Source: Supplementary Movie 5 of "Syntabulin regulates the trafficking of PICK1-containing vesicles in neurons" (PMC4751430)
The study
PICK1 is a peripheral membrane protein with a PDZ domain, which binds membrane receptors, and a BAR domain, which binds lipids. Syntabulin is a kinesin-binding adaptor protein. The authors express tagged versions of both in cell lines and neurons and ask how PICK1-containing vesicles are transported.

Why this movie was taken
It is the post-drug half of a before/after pair testing the role of the actin cytoskeleton; a separate pair uses nocodazole, which disrupts microtubules. A COS7 cell expresses RFP-PICK1 (red) and full-length GFP-syntabulin (green), shown as one merged panel. It was treated with cytochalasin D (2 µg/ml), which destabilises actin, for 40 min before this recording. Live fluorescence imaging, 60x objective, one frame every 2 s for 2 min (61 frames). No clock or scale bar is visible. The legend says the same cells as Movie 2, but the matching pre-drug recording is probably Movie 4.

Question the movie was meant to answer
After cytochalasin D, what do the red and green signals do over 2 min, and do any spots change position?

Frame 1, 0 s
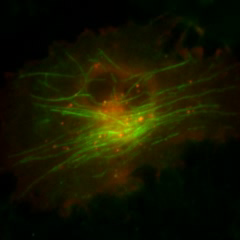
This COS7 cell carries PICK1 on vesicles that sit among syntabulin-coated filaments. PICK1's BAR domain binds curved membrane and its PDZ domain binds receptor tails, while syntabulin is known from other work as a microtubule-associated protein that links cargo to the kinesin-1 motor KIF5B (PMC10287671), which walks toward microtubule plus ends, usually outward. Actin could also matter, by anchoring vesicles, moving them with myosin or shaping the cell edge. The experiment asks whether PICK1 vesicles still move once cytochalasin D has capped filament ends and disturbed the actin network.

After 40 min in drug, GFP-syntabulin still lies along long, gently curved filaments that bundle densely beside the two-lobed or double nucleus and fan out toward both ends of the cell, much as in the pre-drug recording of what looks like this same cell. They are probably microtubules, which cytochalasin should spare, though no tubulin marker confirms this and overexpressed syntabulin may itself favour bundling. RFP-PICK1 marks discrete puncta, many on or next to these filaments, and a diffuse juxtanuclear pool, perhaps Golgi or recycling endosomes. Some puncta carry both signals, as expected if syntabulin is on the vesicles, but a filament passing beneath would look the same. PICK1 also collects in patches along a margin that is somewhat more ragged than before the drug, which fits actin disruption, although no actin marker confirms it. A single frame cannot show which vesicles are moving.

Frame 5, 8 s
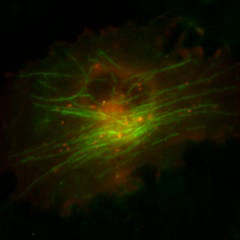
PICK1 vesicles still move after 40 min in cytochalasin D, a few in short runs and in both directions. Below and to the side of the nucleus, one punctum appears to jump inward among the syntabulin filaments within the first 2 s, then creeps on and pauses beside its neighbours. On the far side another shifts inward along its filament, while a third slides outward along the long filament running toward the cell's lower margin. If the filaments are microtubules with plus ends outward, the outward run fits kinesin-1 and the inward ones dynein, but neither motor is labelled.

A punctum also appears beside the juxtanuclear PICK1 pool, on the bundle's flank; it may have left the pool or come into focus. Most others, including the brightest in the bundle, only jiggle, perhaps tethered or between runs. The filaments and ragged margin barely change, so filament drift does not explain the runs. This suggests an intact actin network is not essential, though residual actin and slower transport remain possible.

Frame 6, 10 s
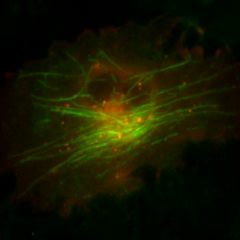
PICK1 vesicles keep making short, independent shifts in both directions, as expected if each engages its own motors rather than being carried by flow of the cytoplasm. In the trio below and to the side of the nucleus, one punctum slips inward, closing on a neighbour that barely moves. On the opposite side, a vesicle continues inward along its syntabulin filament, while the punctum flanking the upper edge of the bundle shifts outward. The one on the long lower filament creeps slightly farther outward, close to the level of jiggle.

Because neighbouring vesicles differ while the filaments only flex slightly, drift or contraction of the weakened cortex cannot explain all these shifts. Opposing kinesin and dynein remain the likely source, though steps this short over 2 s could include constrained diffusion. The bright puncta in the bundle, some with both signals, hardly move, so carrying syntabulin, if they do, is not enough to make a vesicle run at this moment.

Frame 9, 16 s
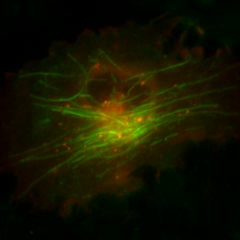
PICK1 vesicles now make longer, directional runs, strengthening the case for motor transport despite cytochalasin. On the side where the filaments fan out past the nucleus, one punctum travels inward along a syntabulin filament, slowly at first and fastest in the last 2 s, while another on a lower filament creeps the same way. Across the cell, a punctum beside the juxtanuclear pool stretches into a streak and shifts outward, mostly after 12 s, a displacement about as long as the inward run.

In the trio, the outermost punctum jumps outward between 12 and 14 s and then pauses, another edges outward, and the third stays put. This run-and-pause behaviour fits intermittent motor engagement, probably dynein and kinesin acting on different vesicles. Two puncta beside the nucleus become one elongated spot; fusion, overlap or loss of focus could explain it. The bundle's bright puncta still barely move, and the filaments hold their layout, so they remain usable tracks.

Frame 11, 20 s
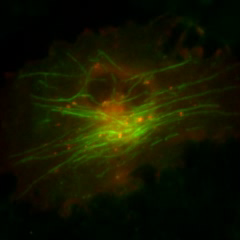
PICK1 vesicles continue in sustained runs, and several keep their direction, which argues further against diffusion. The punctum that streaked away from the juxtanuclear pool makes a fast outward run by 18 s, then slows sharply beside a vesicle that barely moves. Across the cell, the inward traveller from the previous interval keeps going along its syntabulin filament but slows. The vesicle that had only crept on the lower filament now moves faster inward and reaches the place of a fainter punctum, so the two overlap or touch. Kinesin and dynein probably drive these opposite runs, and the drug-weakened actin network has not stopped either.

In the trio, the outermost member edges outward, while the middle one jumps inward by 20 s onto the stationary third, so the two appear as one tall spot. That convergence could be contact or simple overlap.

Not every movement is a run. A punctum away from obvious filaments jumps outward and then partly returns, as expected of a loosely held vesicle or one pulled by opposing motors. The bundle's bright puncta stay parked.

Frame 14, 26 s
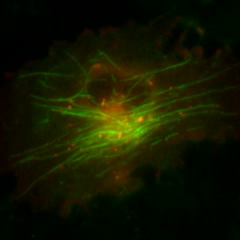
PICK1 vesicles are still being carried in cytochalasin, and the clearest run is now inward. The punctum away from obvious filaments, which had jumped out and partly returned, moves steadily inward in every step. That persistence is hard to explain by diffusion; a motor, probably dynein, seems to pull it along a track too faint to see, since syntabulin need not coat every microtubule. A dimmer vesicle on the long lower filament also creeps inward. It is the one that went outward earlier, so it has reversed, as vesicles carrying dynein and a kinesin do even in a purified system (PMC10662051).

In the trio, a vesicle emerges by 22 s on the inward side of the stationary one, so the middle member probably travelled past it rather than the stationary vesicle splitting. Other vesicles move outward. The one that left the juxtanuclear pool drifts alongside its neighbour onto a curved syntabulin filament and then pauses, perhaps by switching tracks. Another, across the nucleus, shifts outward until 24 s, then stops, and on the lower filament beyond it the two overlapping vesicles part at 24 s with the fainter on the outward side. The bundle's bright puncta remain parked, and the filaments keep their layout.

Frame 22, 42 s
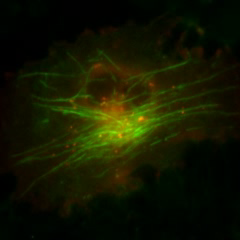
PICK1 vesicles keep alternating pauses and directed moves in cytochalasin, and the longest move is outward. Across the nucleus, the faint vesicle that parted from its nearly still neighbour runs outward along the syntabulin filaments until about 34 s, and from 38 s a similar punctum sits much farther out and pauses. Kinesin probably carries it, though the step after 36 s is long enough to leave its identity uncertain.

On the flank of the bundle leading to the nucleus, a vesicle sits still until 32 s, jumps inward by 34 s, then pauses again. Its neighbour on the next filament moves inward by 30 s and slips back by 36 s, so the two are not pulled together. The vesicle on the long lower filament also ends up farther inward, mostly after 36 s.

Near the juxtanuclear bundle, another vesicle closes on the brightest parked punctum, mostly after 36 s, until the two form one elongated spot; docking, fusion or overlap could explain this. The carrier formed when two puncta merged swings toward the bundle by 34 s and returns by 40 s, looking stretched, as expected of opposing motors or a flexible tether. Beside the pool, a different elongated spot resolves into several puncta, so it was probably overlapping vesicles. The filament layout persists.

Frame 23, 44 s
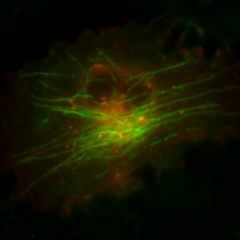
PICK1 vesicles mostly pause over these 2 s, making only short, uncoordinated shifts that fit the gaps between motor-driven runs in cytochalasin. On the side where the filaments fan out past the nucleus, one punctum slips slightly inward along its syntabulin filament, and the one at the nuclear edge shifts a similar distance toward the nucleus and looks stretched, perhaps because two vesicles are beginning to separate or its shape changed during movement. On the opposite side, a vesicle on a lower filament edges inward too. Brief dynein pulls could produce these shifts, but a single step this short cannot exclude tethered diffusion.

The bright puncta in the bundle stay within about their usual jiggle, and the filaments hold their layout, so the tracks are not dragging the vesicles along. Nothing here suggests that transport has stopped; this interval simply adds little to the evidence from the longer runs.

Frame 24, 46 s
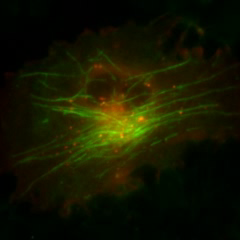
PICK1 vesicles resume small, opposing shifts in cytochalasin, as expected if each is pulled by its own motors. In the cluster below and to the side of the nucleus, one punctum slips outward and a neighbour edges the same way, while a third stays put and another farther out moves inward along a syntabulin filament. Across the cell, a vesicle on a long filament shifts outward. Kinesin and dynein could produce these opposite moves, though tethered diffusion remains possible over a single 2 s step.

The stretched spot at the nuclear edge now shows a bright punctum with a fainter one on its nuclear side, supporting two separating vesicles over a change of shape. The elongated spot capping the nucleus also resolves more clearly into two, but a slight focus change could contribute. The bundle's bright puncta stay parked and the filaments only flex, so their drift does not explain the opposing shifts.

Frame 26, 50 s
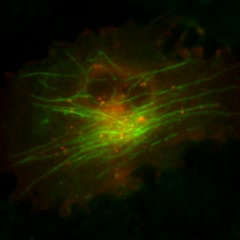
PICK1 vesicles break into a clear outward run in cytochalasin, giving some of the better evidence so far for plus-end transport. In the cluster below and to the side of the nucleus, one vesicle runs outward among the syntabulin filaments in both steps, faster in the second. A neighbour ahead of it moves outward first, by 48 s, then pauses, so the runner catches up. That staggered timing points to separate motors, probably kinesin, rather than shared flow, while an outer neighbour stays almost still. A third member creeps outward, then can no longer be told apart from the arriving runner, so overlap or contact is possible.

At the opposite nuclear edge, the paired puncta shift together toward the nucleus, perhaps linked or sharing a track, as expected of dynein. Across the cell, one vesicle edges outward by 48 s and stops. The spots capping the nucleus blur together again, so focus or jiggle probably explains their earlier separation. The bundle's bright vesicles stay parked.

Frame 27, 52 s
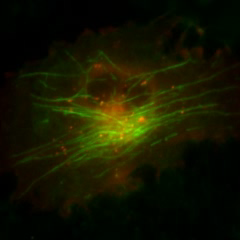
PICK1 vesicles next to the nucleus make the clearest moves in this step, while those in the bundle stay parked. Beside the juxtanuclear pool, one vesicle shifts outward along the nuclear edge and looks stretched, as a vesicle would if it moved during the exposure or were pulled into a tubule. Its neighbour, which carries both signals, barely moves, so the pair separates. A kinesin pull is plausible, but one step cannot establish a run.

At the opposite nuclear edge, the paired puncta swing into line with the adjacent syntabulin filament and shift back outward, reversing their recent move toward the nucleus. Staying together through this turn supports two linked vesicles or one elongated carrier, probably pulled by opposing motors along that track, though a flexible tether could also let them swing.

The cluster where the outward runner arrived now only jiggles, so that run has paused. The filaments keep their layout, so these local moves do not come from track drift.

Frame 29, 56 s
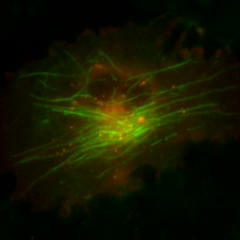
PICK1 vesicles again travel in opposite directions within a small area, as expected of individual motor pulling in cytochalasin. In the cluster below and to the side of the nucleus, one vesicle apparently jumps inward by 54 s, then nearly stops. A clustermate creeps outward in both steps and the outermost stays put. Dynein and kinesin could explain this split, though the jump is fast enough that the vesicle's identity is uncertain.

Above them, a vesicle leaves the outer part of its syntabulin filament and moves inward in both steps, probably on a track with little syntabulin. Across the cell, the faint vesicle that had paused far out along its filament runs outward in both steps, more than its own width each time, and reaches the filament's outer end. Resuming in the same direction after a long pause fits intermittent kinesin pulling.

Beside the juxtanuclear pool, the spot carrying both signals stretches by 54 s, then gives way to a PICK1-rich punctum and a fainter, more syntabulin-rich spot. Carrier splitting is possible, but so is the separation of two overlapping vesicles. The bundle's bright vesicles remain parked.

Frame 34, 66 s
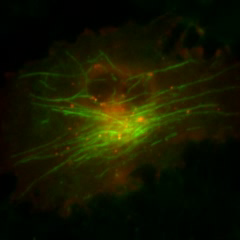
PICK1 vesicles make three sustained runs in cytochalasin, two inward and one outward, the strongest evidence so far that motor transport survives the drug. Beside the nucleus, the vesicle that had left its syntabulin filament runs inward in large steps until 64 s, covering roughly the width of the larger nuclear lobe in 8 s, then stops at the spot flanking the juxtanuclear pool. Dynein probably delivers it there, but docking cannot be told from overlap.

In the cluster below and to the side of the nucleus, the vesicle that had jumped inward by 54 s now runs inward in every step to the edge of the syntabulin bundle, while its clustermates creep or stay put. That contrast rules out shared flow.

At the opposite nuclear edge, the paired puncta move outward throughout, reach the crossing with the upper filament and lie along it by 66 s. This looks like a track switch by a kinesin-driven carrier, and the continued outward motion makes a swinging tether less likely. Farther out on that side, a vesicle waits until 60 s, then creeps outward. The bundle's bright puncta remain parked, and the filaments barely shift, so they do not carry the runners by their own movement.

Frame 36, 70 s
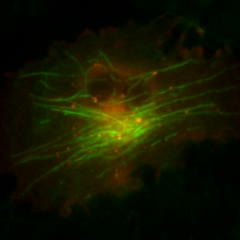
PICK1 vesicles still move independently in cytochalasin, and the outward carrier near the far nuclear edge now supports a track switch. Having reached the upper syntabulin filament, it continues outward along it, quickly until 68 s and then slowly, and its elongated outline becomes compact. Kinesin probably pulls it, and turning of linked vesicles could explain the shape change.

The vesicle that ran inward from the cluster reaches the edge of the bundle by 68 s and parks there, as if its motor disengaged or the dense filaments held it. Nearby, a vesicle outside the bundle jumps inward by 68 s and then pauses, as an intermittent dynein pull could cause. Two neighbours farther out draw together by 70 s, with the outer one moving inward and the inner one outward; contact or overlap is possible.

Where the other inward runner stopped, the spot flanking the juxtanuclear pool fades and is no longer distinct at 70 s. It may have entered the pool or left focus; fusion is not shown. The brightest bundle punctum creeps slightly inward and looks rounder, so it is not fully fixed. The filaments keep their layout.

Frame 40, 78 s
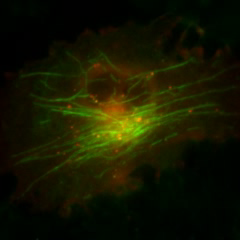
PICK1 vesicles still run both ways in cytochalasin, and one inward run gathers speed, as expected of a cargo waiting and then engaging a motor. Among the filaments below and to the side of the nucleus, a punctum stays almost still until 74 s, starts inward by 76 s, then covers most of its distance in the last 2 s, probably pulled by dynein. Above it, a vesicle beside the bundle's flank moves outward, fastest between 72 and 74 s. Across the cell, another edges outward along a lower filament until 76 s and pauses; kinesin could drive both.

The carrier on the upper filament stops going outward and slips slightly back. At 78 s a fainter punctum appears on its inward side, which favours two linked vesicles now separating, though a new arrival is possible. Beside the juxtanuclear pool, the clustered puncta spread along the nuclear edge at 78 s, again probably separate vesicles. The bundle's bright vesicles remain parked and the tracks hold their layout.

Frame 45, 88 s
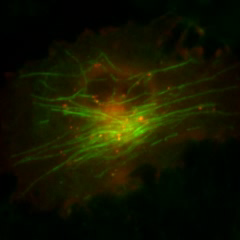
PICK1 vesicles still separate and run in both directions in cytochalasin, and one inward run ends where an earlier one did. The punctum that had just accelerated inward keeps its pace, reaches the edge of the bundle by about 84 s and stops where the earlier runner from the same cluster had parked, so the PICK1 signal there more than doubles. Two vesicles taking the same route to the same stop suggests a shared track, probably with dynein pulling; whether they fuse or only overlap cannot be told.

On the side where the filaments fan out past the nucleus, a vesicle shifts outward along its syntabulin filament by 80 s, nearly stops until 84 s, then jumps farther by 86 s and pauses again, as intermittent kinesin pulling would produce. Farther out, a punctum ends slightly inward, so shared flow is unlikely.

Near the far nuclear edge, the fainter partner leaves the carrier on the upper filament and travels inward along a branching filament, mostly by 84 s, while the brighter one slips back only a little. This strengthens the case for two vesicles. On the bundle's opposite flank, another vesicle shifts outward and looks stretched or double. The bundle's bright puncta only creep, and the tracks keep their layout.

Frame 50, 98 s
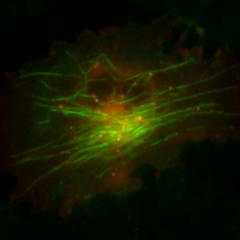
PICK1 vesicles keep moving independently in cytochalasin, with the partner that left the upper syntabulin filament giving the most persistent run. It continues inward along its branching filament in small steps, while the brighter vesicle it left shifts slightly outward by 90 s and then stays put. This further supports two separate vesicles, probably with dynein pulling the fainter one.

Across the nucleus, a vesicle beside the bundle's flank jumps outward by 90 s, creeps on until 94 s and then pauses, as intermittent kinesin pulling would cause. Below it, two neighbouring vesicles move toward each other: one separates inward from a nearly still punctum, mostly between 90 and 92 s, while another, distinct from 90 s, creeps outward in most steps. Opposite movement over so short a distance again points to individual motors rather than flow.

At the nuclear edge, the paired puncta draw together and then line up again without travelling, which suggests a flexible tether or loose contact. The brightest bundle vesicle only creeps inward, and the tracks keep their layout.

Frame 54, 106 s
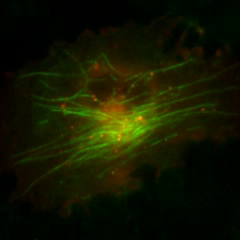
PICK1 vesicles still travel both ways in cytochalasin. The fainter vesicle on the branching syntabulin filament keeps going inward, mostly between 102 and 104 s, while its former partner on the upper filament edges outward at about the same time. Their divergence further supports two vesicles, probably pulled by dynein and kinesin respectively.

Farther out on that side, a vesicle shifts outward along its filament until 102 s and then pauses, with its outer neighbour edging the same way. A little filament movement could contribute to that shared shift. Across the cell, a punctum near the end of the bundle creeps inward after 102 s and looks stretched at 106 s. Below it, the two vesicles that had been approaching each other meet by 102 s, and the joined spot then moves inward, fastest in the last 2 s, leaving the outermost one behind. Meeting and then leaving as one suggests that they share a carrier or a track, with dynein probably pulling, though overlap is possible.

The brightest bundle vesicle stays parked, and the filaments keep their layout.

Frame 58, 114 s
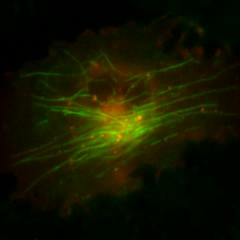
PICK1 vesicles still travel in cytochalasin, and two inward runs share a jump-then-creep pattern that fits brief dynein pulls. Near the outer end of the bundle beside the nucleus, the stretched punctum that had been creeping inward jumps farther inward by 108 s, becomes more compact, then slows. On the long lower filament, another vesicle also moves most by 108 s and creeps on until 114 s. The joined spot that had started inward below the nucleus continues to 108 s, then slips back outward, a reversal that fits opposing motors.

Below the bundle, a spot with both signals shifts inward mostly between 110 and 112 s and then nearly stops. Its syntabulin signal moves with it, so syntabulin is probably on that vesicle, and carrying a kinesin adaptor does not commit it to outward travel.

The vesicle on the upper syntabulin filament also reverses, jumping inward by 110 s and then pausing. Its former partner stays almost still on the branching filament, so that long run has paused. The nuclear-edge pair tightens without travelling, the bundle's bright vesicles stay parked, and the tracks barely flex.

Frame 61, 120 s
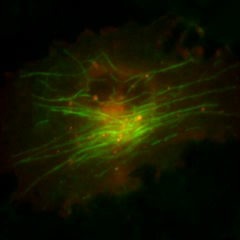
PICK1 vesicles are still moving at the end of the recording, after more than 40 min in cytochalasin. Toward the outer end of the long filaments across from the bundle, the outermost vesicle moves outward along its syntabulin filament, farthest by 118 s and more slowly after, while its inner neighbour barely shifts. That contrast favours an individual pull, probably by kinesin, over filament drift. In the cluster below and to the side of the nucleus, another shifts outward by 116 s, then stops and dims, probably leaving focus.

The vesicle on the upper filament slips a little farther inward, and its former partner stays paused. The nuclear-edge pair, the bundle's bright vesicles and the spot with both signals essentially hold their places.

Across the 2 min, intermittent runs in both directions along persistent filaments argue that PICK1 transport does not require an intact actin network. This movie alone cannot show whether the drug changes run speed or frequency, or that syntabulin drives the runs.

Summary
PICK1 marks vesicles in this COS7 cell, while syntabulin lines long, bundled filaments, probably microtubules. Vesicles appear to pause, engage motors and run either way, as expected of cargo served by kinesin and dynein, though neither motor is labelled. After 40 min in cytochalasin D, one vesicle across the nucleus is already travelling inward along its filament and continues to 20 s, while another leaves the juxtanuclear pool outward at 16–20 s. One away from obvious filaments is carried inward at 20–26 s. A faint vesicle probably runs outward in stages at 24–58 s, pausing midway, and another runs outward at 46–50 s. At 56–66 s a vesicle runs inward beside the nucleus while a paired carrier moves outward to the upper filament. Two vesicles from one cluster run inward in turn, at 52–68 and 74–84 s, along the same route to the same stop at the bundle's edge. By 78–88 s the pair separates, and its fainter member continues inward until about 106 s. An outermost vesicle still moves outward at 114–120 s. Many vesicles, especially bright ones in the bundle, remain parked or creep. The filaments flex but keep their layout, so they can serve as persistent tracks.

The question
Yes, spots change position: individual PICK1 vesicles run in both directions, while syntabulin filaments mostly stay put. The clearest evidence is 0–26, 52–84 and 78–106 s; the 52, 78 and 120 s frames show the pair joined, separating and far apart. Neighbours move differently, which rules out whole-cell drift. Movie 4 looks like the same cell before the drug, whereas Movie 2, named in the legend, shows a different cell. Puncta that shift beyond jiggle over 20 s make up 34–37% before cytochalasin and 23–31% after, so movement persists and may fall modestly. In the nocodazole pair the same measure falls from 14–20% to 2–3%, as expected if transport depends mainly on microtubules. Each comparison is one cell, no actin marker confirms disruption, and nothing here shows that syntabulin drives the runs.

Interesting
First, syntabulin-coated filaments hardly lengthen or shorten between 0 and 120 s, although microtubules in many cells grow micrometres per minute, and their overall fan resembles the one before the drug. Syntabulin may stabilise microtubules or prefer stable ones; overexpression could cause either. In the nocodazole cell, syntabulin structures largely survive while vesicle movement nearly stops, so the coated filaments may not be the only tracks. Moderately sure. Label tubulin, acetylated tubulin and EB1 across expression levels.

Second, syntabulin near the lower margin forms short segments in line, whose gaps largely persist throughout. It may coat one microtubule in cooperative patches, though separate fragments or out-of-focus stretches are possible. Low confidence. Image tubulin with syntabulin in three dimensions, then bleach segments to measure exchange.

Third, most running vesicles carry a modest syntabulin signal that moves with them, in similar proportion to PICK1 whichever way they travel, and a strongly double-labelled spot moves inward late. Syntabulin might sit on cargo without setting direction, but channel leakage in the compressed merge could supply the weaker signals, so apparent differences between running and parked vesicles are unreliable. Low confidence. Track vesicles with simultaneous two-channel imaging, then deplete syntabulin or block its kinesin binding.

